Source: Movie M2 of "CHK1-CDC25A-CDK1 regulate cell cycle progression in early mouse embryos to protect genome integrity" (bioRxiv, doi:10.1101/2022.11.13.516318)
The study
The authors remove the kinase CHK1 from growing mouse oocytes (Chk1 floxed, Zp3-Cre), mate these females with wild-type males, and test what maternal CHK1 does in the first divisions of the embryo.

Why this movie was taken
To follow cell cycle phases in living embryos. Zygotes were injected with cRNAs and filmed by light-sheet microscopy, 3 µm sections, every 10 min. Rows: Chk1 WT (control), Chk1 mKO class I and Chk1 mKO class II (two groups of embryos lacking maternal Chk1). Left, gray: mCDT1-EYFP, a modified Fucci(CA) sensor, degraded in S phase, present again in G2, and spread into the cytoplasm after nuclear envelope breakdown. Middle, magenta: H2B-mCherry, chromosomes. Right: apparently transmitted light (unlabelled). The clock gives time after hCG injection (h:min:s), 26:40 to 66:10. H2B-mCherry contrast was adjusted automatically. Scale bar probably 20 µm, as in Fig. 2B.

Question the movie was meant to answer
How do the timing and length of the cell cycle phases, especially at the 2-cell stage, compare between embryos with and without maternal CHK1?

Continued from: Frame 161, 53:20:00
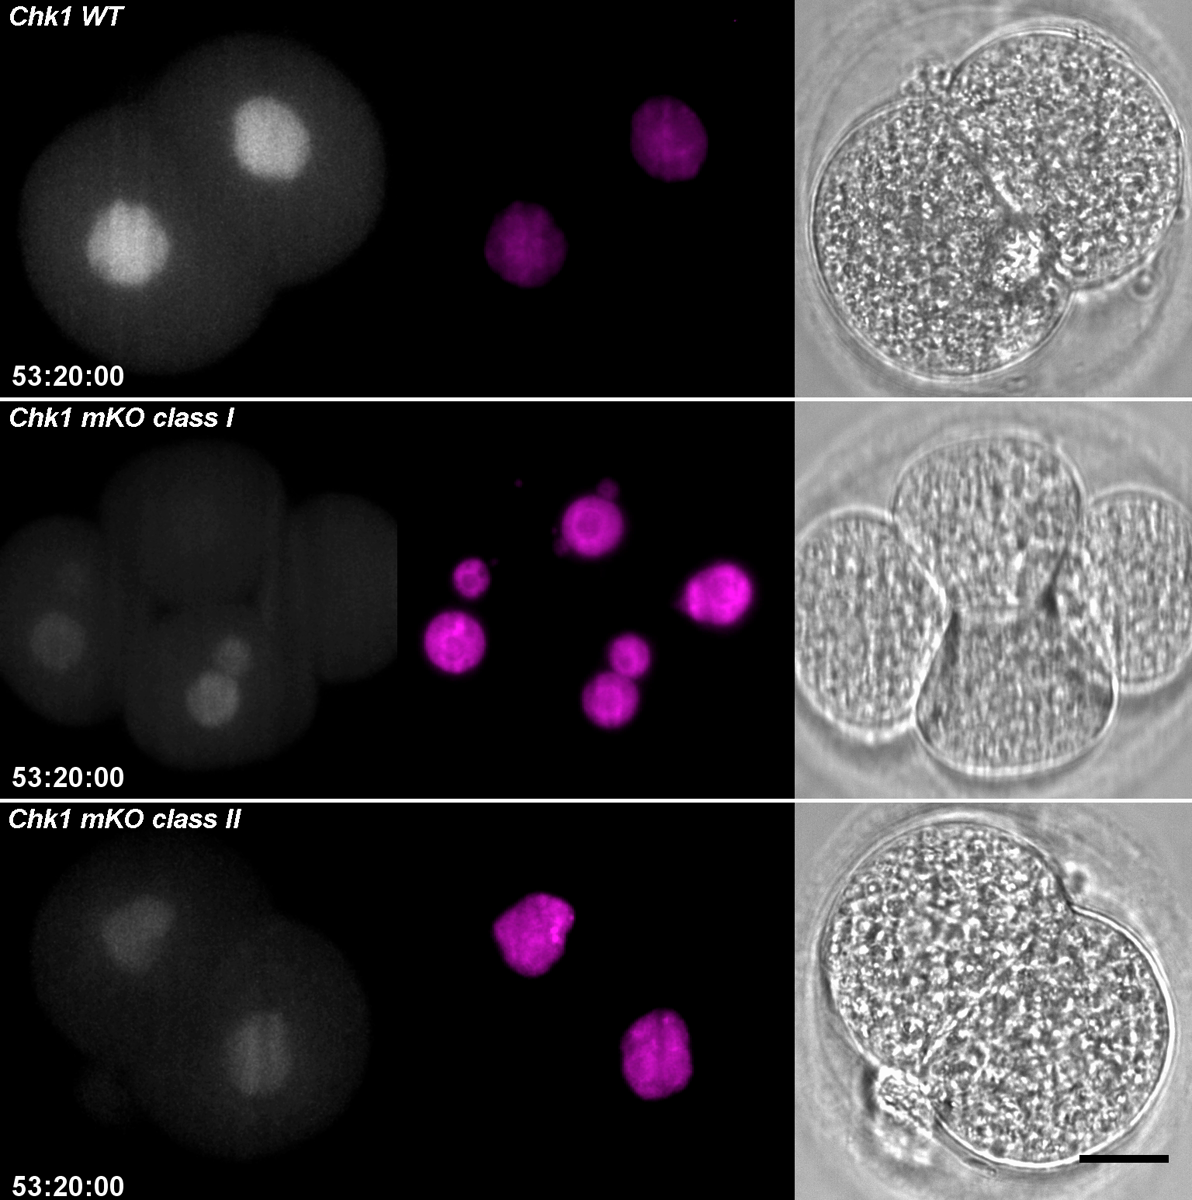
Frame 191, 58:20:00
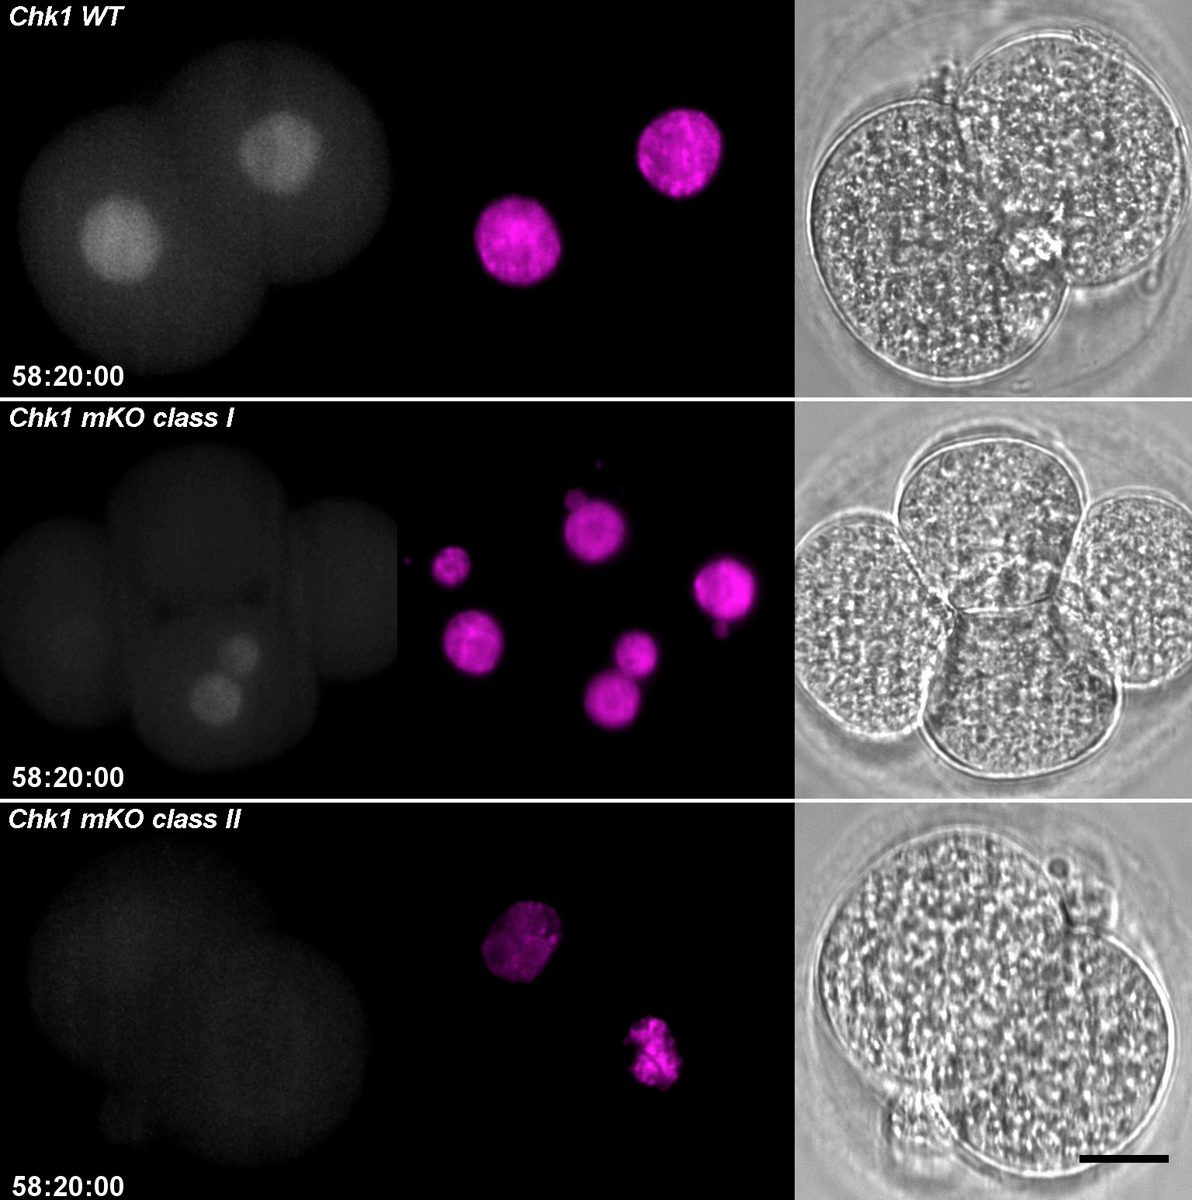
One class II blastomere finally seems to enter mitosis, about 23 hours after clear sensor return, so the arrest suggested at 53:20 was, at least there, an extreme G2 delay. Its nucleus is still round at 58:10 and gives way within ten minutes to a compact, irregular cluster of condensed chromatin, most like prometaphase chromosomes. Death-related condensation is possible, and the sensor is now too weak to report envelope breakdown. Its sister remains uncondensed (its H2B dimming is probably automatic contrast), so the two have lost synchrony, perhaps because CDK1 crosses its threshold independently in each.

The control's mCDT1-EYFP also fades gradually while staying nuclear. This favours sensor turnover with falling synthesis over new DNA replication as the cause of class II's earlier fading. Its chromatin becomes more speckled by 58:20, perhaps early condensation, but its nuclei are intact about 17 hours into G2.

No class I blastomere divides roughly 20 hours after S-phase entry; sensor persists clearly only in one nucleus and its attached body, fitting prolonged arrest.

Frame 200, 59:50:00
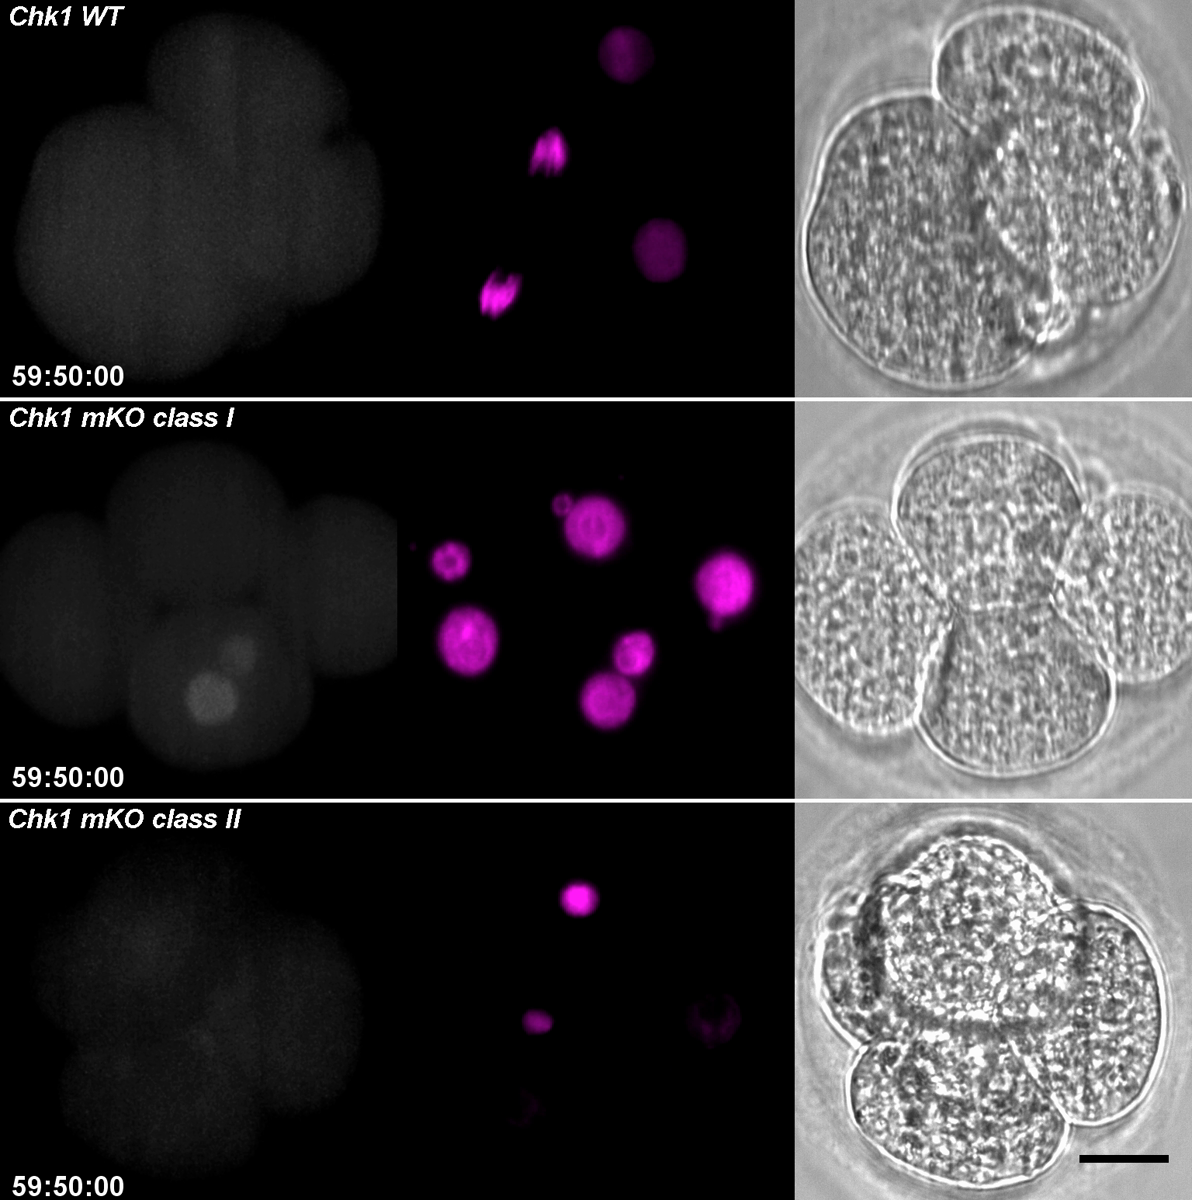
The control and class II embryos both complete the 2-cell stage at nearly the same time, while class I stays arrested. In the control, one nucleus loses mCDT1-EYFP and condenses by 58:40, and two compact chromosome sets stand apart by 59:10. Its sister's sensor disperses between 59:00 and 59:10, with anaphase at 59:50, after roughly 18 hours of G2.

Class II's condensed chromatin was indeed mitotic, not dying: it forms a plate by 58:40 and splits at 58:50. The sister condenses by 59:10, begins to split at 59:40 and has separated by 59:50. There are no obvious bridges, but a small chromatin piece lies off the plate before each division. Its lag of about 50 minutes resembles the control's 40, weakening the claim that class II's asynchrony was abnormal.

These mitoses take only about 30-50 minutes from breakdown to anaphase in either embryo, whereas class I's early second mitosis took 80-120. Its chromosomes probably could not align readily.

Class II began its second cycle hours earlier, yet gains no lead now. Mitotic entry may await a developmental cue, perhaps zygotic gene products, rather than fixed time since replication; one embryo per group cannot establish this.

Class I's nuclei remain uncondensed.

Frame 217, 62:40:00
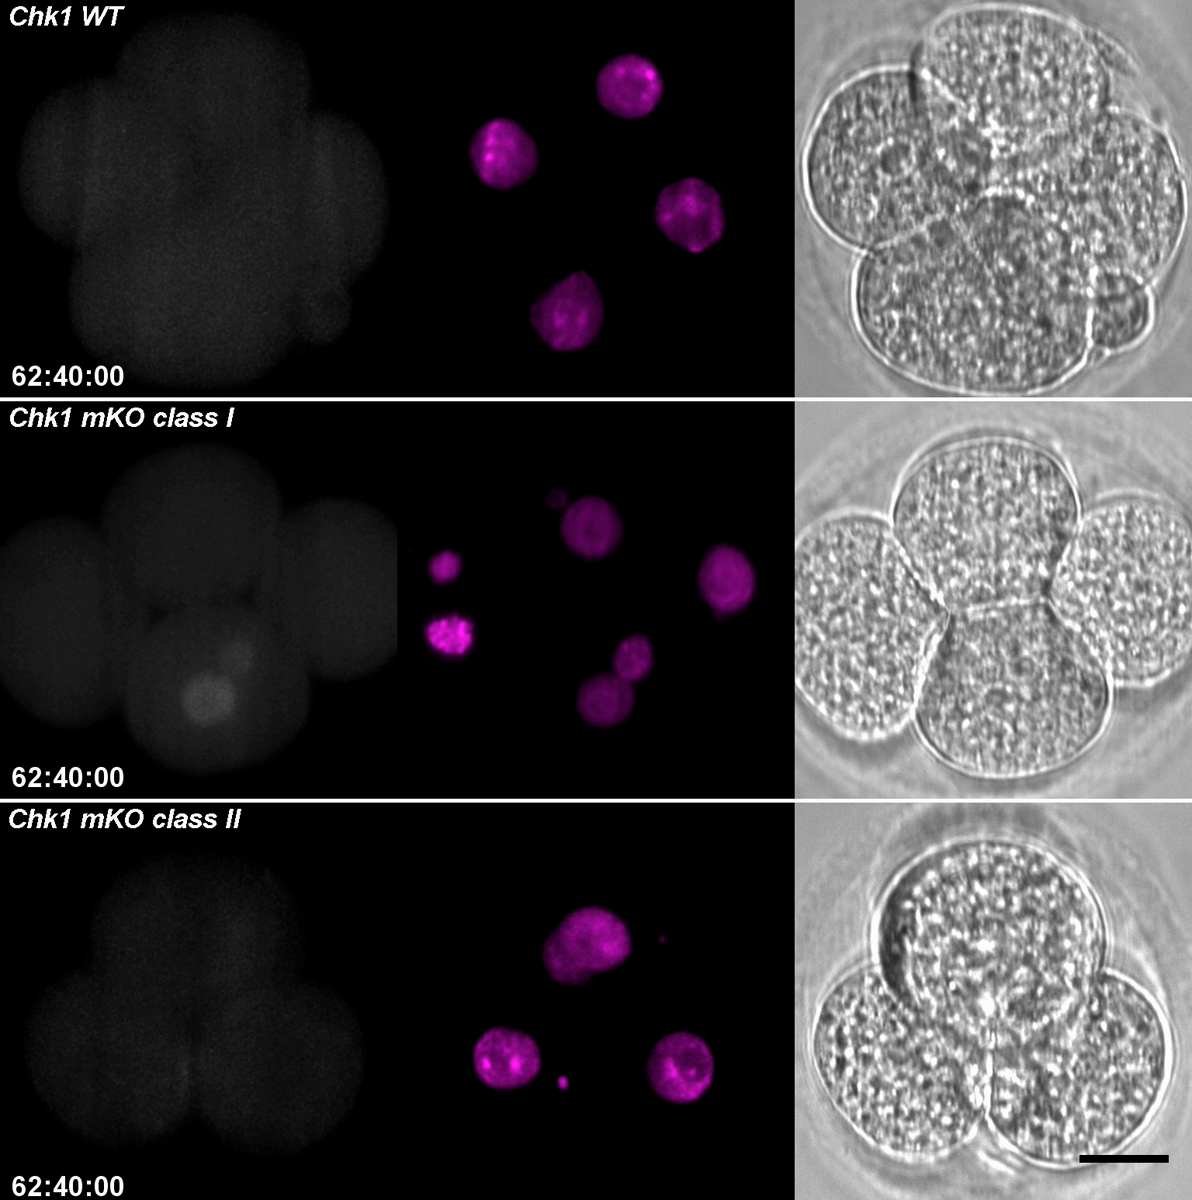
The control's four blastomeres pass through a short G1 and probably enter their third S phase. mCDT1-EYFP returns faintly to the earlier-dividing pair by 60:20 and goes by about 61:00; the later pair shows it from about 60:50 to 61:30 and loses it by 62:00. The sequence follows the staggered divisions, although such weak sensor makes timing approximate.

Class II also rebuilds four decondensed nuclei by 60:20, but its sensor is too faint to stage them. Small H2B-mCherry bodies remain outside them, probably from the pieces that lay off the plates, which fits minor missegregation. Two nuclei come to overlap, probably because one blastomere shifts behind its neighbour, though furrow regression is not excluded.

One class I blastomere now condenses its chromatin abruptly between about 62:20 and 62:40, roughly 26 hours after it was formed, so its arrest was a long delay. Its separate body compacts simultaneously, as expected if both respond to CDK1 in shared cytoplasm; dying chromatin remains possible. The other nuclei stay uncondensed.

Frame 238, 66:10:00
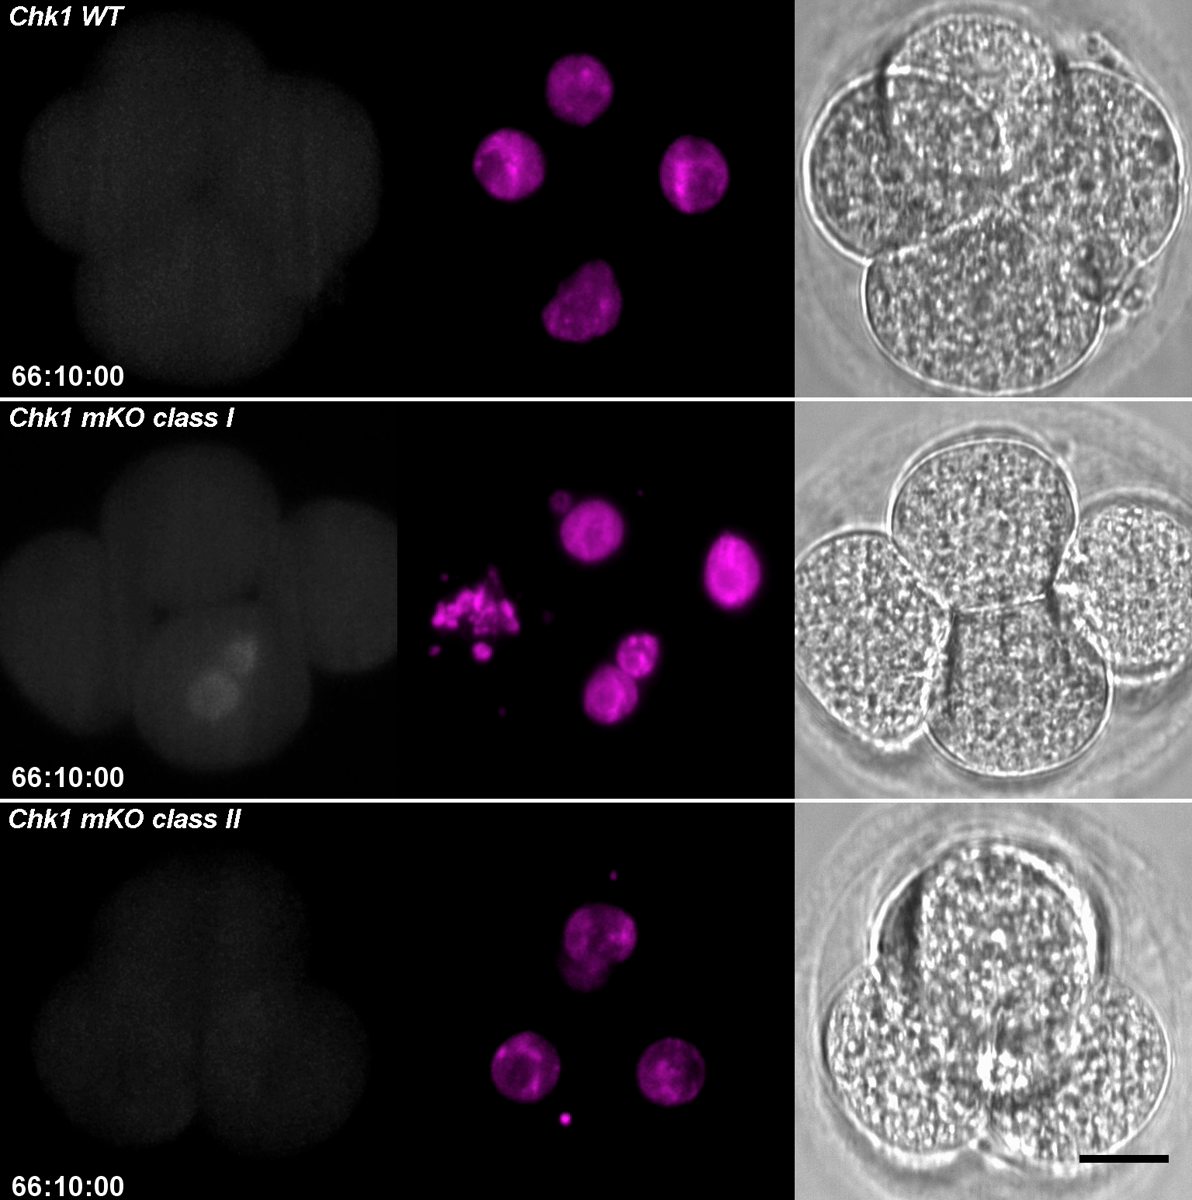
The long-delayed class I blastomere has entered mitosis but cannot complete it, more than three hours after its chromatin condensed. The chromatin of its separate body resolves into clumps and joins the rest by 63:10. The H2B-mCherry clusters spread into many separate pieces by 63:20, form at least three groups by 64:20, and largely regather by 65:00 into a ragged mass with outlying bodies that persists at 66:10. No sustained separation into two sets or furrow appears, although some chromatin passes the edge of view around 64:30. This movement within an intact cell makes dying chromatin less likely. Broken or incompletely replicated chromosomes probably fail to attach and align, perhaps on a multipolar spindle; in human cells, chromosomes from micronuclei often fail to align [PMC6051344]. The spindle checkpoint could be delaying exit, but it is weak in normal 2-cell mouse embryos [PMC10965688], so failed anaphase is also possible.

The other class I nuclei stay uncondensed. In the sensor-positive one, mCDT1-EYFP fades until its attached body, which holds its level, is about equally bright, so turnover or import differs between the two compartments.

Control and class II keep four interphase nuclei, too sensor-poor to stage. Two overlapping cell outlines in class II argue against furrow regression, while its small H2B bodies persist. Thus early mitotic entry went with lasting damage in class I, whereas class II kept pace with the control.

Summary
Maternal stores drive the early cycles, and CHK1 normally helps hold CDK1 off until DNA is replicated. Both embryos lacking maternal CHK1 broke down their pronuclei at 27:20-27:30, the control at about 32:10-32:20. First mitoses lasted similar times (mutants about 90 minutes, control 80-100), and G1 was short in all three. They differed afterwards. Class I lost nuclear mCDT1-EYFP from 30:20, regained it at about 33:00 and re-entered mitosis by 34:30-34:40. This mitosis took 80-120 minutes to reach anaphase, against 30-50 in the other embryos' second mitoses, and its chromosomes bridged and fragmented (37:00). Its four cells still began S phase by 38:40, but none divided afterwards. One condensed its chromatin at 62:20-62:40 and remained in a disordered mitosis at 66:10. Class II replicated from 30:10 to about 33:30-34:20, then stayed in G2 until 58:10-58:20. The control replicated from about 35:25 to 40:30-41:20 and stayed in G2 until 58:40-59:10. Both reached four cells at about 60:00. Early mitosis before replication was finished probably explains class I's damage.

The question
The movie answers partly: phase timing is readable, but there is one embryo per group. First mitosis came 4-5 hours earlier without maternal CHK1 (27:20 versus 32:00), but fertilisation times may differ, and in another movie of the same study the control lagged the mutants by only about half an hour, so this gap is weak evidence. At the 2-cell stage, judged by the same sensor threshold, S phase lasted about 2.5-3 hours in class I, 3.5-4 in class II and 5-6 in the control. G2 lasted about 1.5, 24 and 18 hours, and first to second anaphase took roughly 7, 30 and 25.5 hours. Frames from 33:00 to 37:00 show class I's shortening; 41:10 and 58:10-59:50 show the others. G1 hardly differed (about 1.3-1.6 hours in all three). Why the mutants diverge is not shown.

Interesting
1. Class II and the control divided to four cells within an hour of each other, although class II began its 2-cell stage about five hours earlier. A developmental clock, perhaps zygotic transcription, may set this mitosis. Confidence is low, since coincidence is possible. Test: film many embryos, compare absolute times, and block transcription or WEE1/MYT1.

2. Class I shortened one G2 to 1.5 hours, then its cells held back mitosis for a day or more. The delay is clear; its cause is not. A CHK1 supply from the paternal allele or other damage signalling might explain it. Test: mate mutant females with Chk1-deficient males, add CHK1 or ATM inhibitors, and stain for γH2AX and CHK1.

3. Class I's separate chromatin bodies lost sensor slightly after their main nuclei at 38:00-38:30, and regained it hours later (from about 45:00). They may replicate late or import poorly; in human cells many micronuclei take up little EdU [PMC6051344]. Confidence is moderate in the lag, low in the cause. Test: EdU pulses with a lamin stain and an inert nuclear import reporter.

